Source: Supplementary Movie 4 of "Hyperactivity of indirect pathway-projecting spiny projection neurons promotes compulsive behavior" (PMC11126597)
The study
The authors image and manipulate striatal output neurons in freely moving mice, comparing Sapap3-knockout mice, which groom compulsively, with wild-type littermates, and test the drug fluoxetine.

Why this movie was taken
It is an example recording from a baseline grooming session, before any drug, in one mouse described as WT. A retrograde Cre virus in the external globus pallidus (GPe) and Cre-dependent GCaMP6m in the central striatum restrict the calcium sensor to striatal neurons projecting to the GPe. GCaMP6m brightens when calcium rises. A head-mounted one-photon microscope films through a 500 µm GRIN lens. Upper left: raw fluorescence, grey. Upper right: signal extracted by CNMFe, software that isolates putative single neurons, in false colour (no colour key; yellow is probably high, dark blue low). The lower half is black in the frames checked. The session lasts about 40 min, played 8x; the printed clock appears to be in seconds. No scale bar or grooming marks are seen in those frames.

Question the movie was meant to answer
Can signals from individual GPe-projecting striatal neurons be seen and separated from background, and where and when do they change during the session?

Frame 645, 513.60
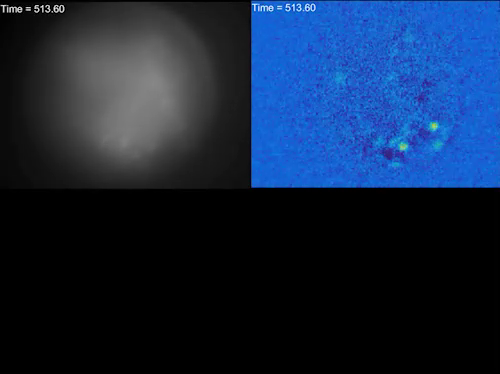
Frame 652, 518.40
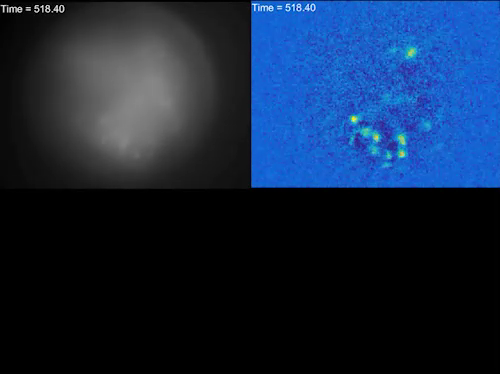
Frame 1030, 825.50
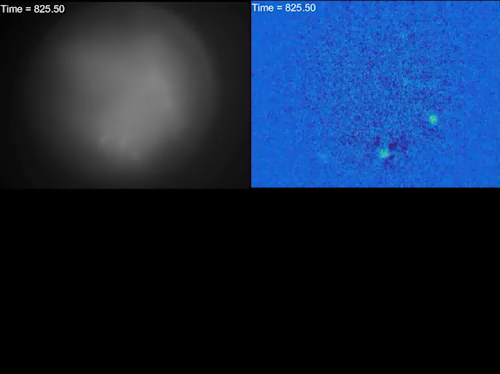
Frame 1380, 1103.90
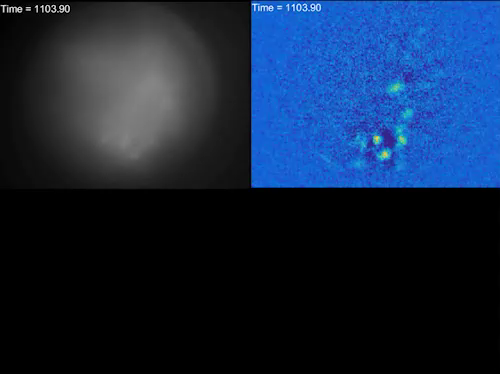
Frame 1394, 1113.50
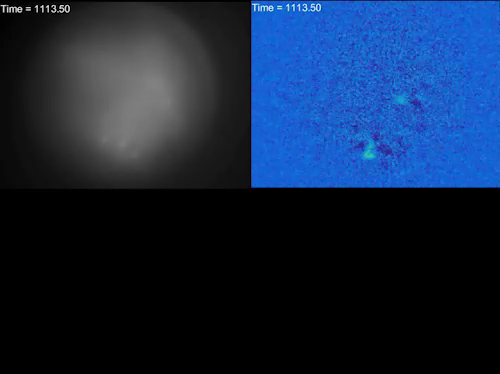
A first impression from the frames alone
The most persistent 'large cell' seems to contain two units that can light up separately. Frames: at 345 and 1631 s this source is one saturated ellipse. At 691 s the same footprint resolves into two touching beads along its long axis. At 1036 s only a small spot near the outer bead's position is bright. At 758, 1444 and 2318 s the signal sits near the inner bead's position instead. At 2313 s it is curved and lobed. The positions match in a fixed crop to a small part of a cell width. Inference: this is two adjacent neurons that often fire together, or a soma and proximal dendrite that sometimes signal alone. Either reading changes the account of one unusually persistent neuron, because alternating units could produce its long bouts, such as 988-1003 s. The 1444 s spot lacked a raw match and lay in a dark zone, so it is the weakest example.

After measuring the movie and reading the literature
One bright "cell" is really two sources
The brightest elongated spot in this mouse-striatum movie contains two overlapping light sources, probably two neighbouring neurons, which light up largely separately in 35 of 57 strong frames although the saturated colour display makes them look like one cell.

Limits first: only every sixth frame was available, 4.8 s apart, and neither CNMF-E on the original pixels nor a structural stack could be used. Two light sources can therefore be shown; two neurons can only be inferred.

The movie shows GPe-projecting striatal neurons brightening as calcium rises. Its most conspicuous source is an elongated patch at the side of the lower cluster. The first reader saw beads and lobes in the colour panel and suspected two units. That panel saturates, so the flashes at 346 and 1631 s look alike.

The grey raw panel is decisive. Brightness at the two ends follows two branches, with classes peaking 4.3 pixels apart. Of 57 strong frames, 35 carry under 10% of the other unit, 9 carry 10-25% and 13 contain both; without the template frames it is 23, 9 and 13 of 45. Templates learned in one half of the session and tested in the other at least halve the error of a single source in 25 of 39 strong frames, but in 0 of 26 for each of two control cells. A third control gave 13 of 26; it also scores as two-peaked. Landmarks differ by about 0.2 pixel between classes, so movement is not the cause. The 346 s flash is the outer unit and the 1631 s flash the inner. Six of the reader's eight named times agree with the raw signal; 1036 and 1444 s do not.

Separate neurons are the likely cause. Unmixed traces correlate at 0.09, and the inner unit fades more slowly (median 30% left after 4.8 s against 8%), though individual values overlap and firing duration may contribute. Soma and dendrite of one cell remain possible.

'Often fire together' is not supported for strong frames: 2 joint, 1.7 expected. Weak frames do show an excess, 10 against 3.2, which may be leakage. Alternation extends the bout near 660 s; in the 988-1003 s bout the inner unit is active throughout.

Two-peaked patches occur in Movies 1 (6 of 38) and 3 (2 of 11), by a cut-off the target itself narrowly misses; Movie 2 had 2 testable sources, neither two-peaked. Overlap is a stated property of this imaging and a reason for CNMF-E. The source figures opened, including Fig. 5 and Supplementary Figs 9 and 10 on this experiment, show no footprint for this mouse. The movie cannot show whether the authors' cell list merged the pair, so no conclusion of theirs is challenged. The finding is real but ordinary.

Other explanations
1. Soma plus dendrite of one cell (about 11%). For: touching, elongated, aligned; weak joint excess. Against: similar size and top weight (287 and 295), and in 35 of 57 strong frames the other is <10%. The excluding test, a structural stack with full-rate traces, could not be run.
2. Saturation, compression or background subtraction (about 2% for the whole effect). It likely explains the two failed spots and the single-ellipse look in colour. It does not explain recurring classes in unsaturated raw pixels in both halves.
3. Tissue movement (about 1%). Class difference in landmarks about 0.2 px against a 4.3 px jump.
4. Leakage from neighbours (149,115) and (120,103): correlation with either unit -0.12 to 0.02.
5. Three or more units: PC3 2.6%; weak ones not excluded.

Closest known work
PMC5871355 (CNMF-E; passages opened), nearest: states that high spatial overlap is intrinsic to one-photon microendoscopy, uses dorsal striatum recordings, and demixes two overlapping neurons. Same phenomenon; left as new is only that this one patch in this movie is such a pair. PMC8815790 (TUnCaT; passages opened): neighbours and dendrites put false transients into a cell's trace, recognised by spatial profile; same logic, other tissue. PMC12844889 (passages opened): nearby striatal direct-pathway neurons are more co-active; our single pair, in a GPe-projecting population, shows no excess in strong frames but an excess in weak ones, so it does not contradict this. PMC7384547 (abstract only): curating CNMF-E footprints.

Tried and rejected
Colour-panel bead amplitudes: saturate near 205-217. One-source model: leaves about 0.17-0.19 median residual against 0.06-0.08 with two. Frequent co-firing: first NMF gave 26 joint frames against 3.4 expected and trace correlation 0.37, but its footprints overlap (cosine 0.47); the first template threshold gave 13 against 5.5; excess lost at thresholds 40 and 60, kept at 20. Fixed firing order: handovers 4 against 2, no evidence. Movement and neighbour leakage.

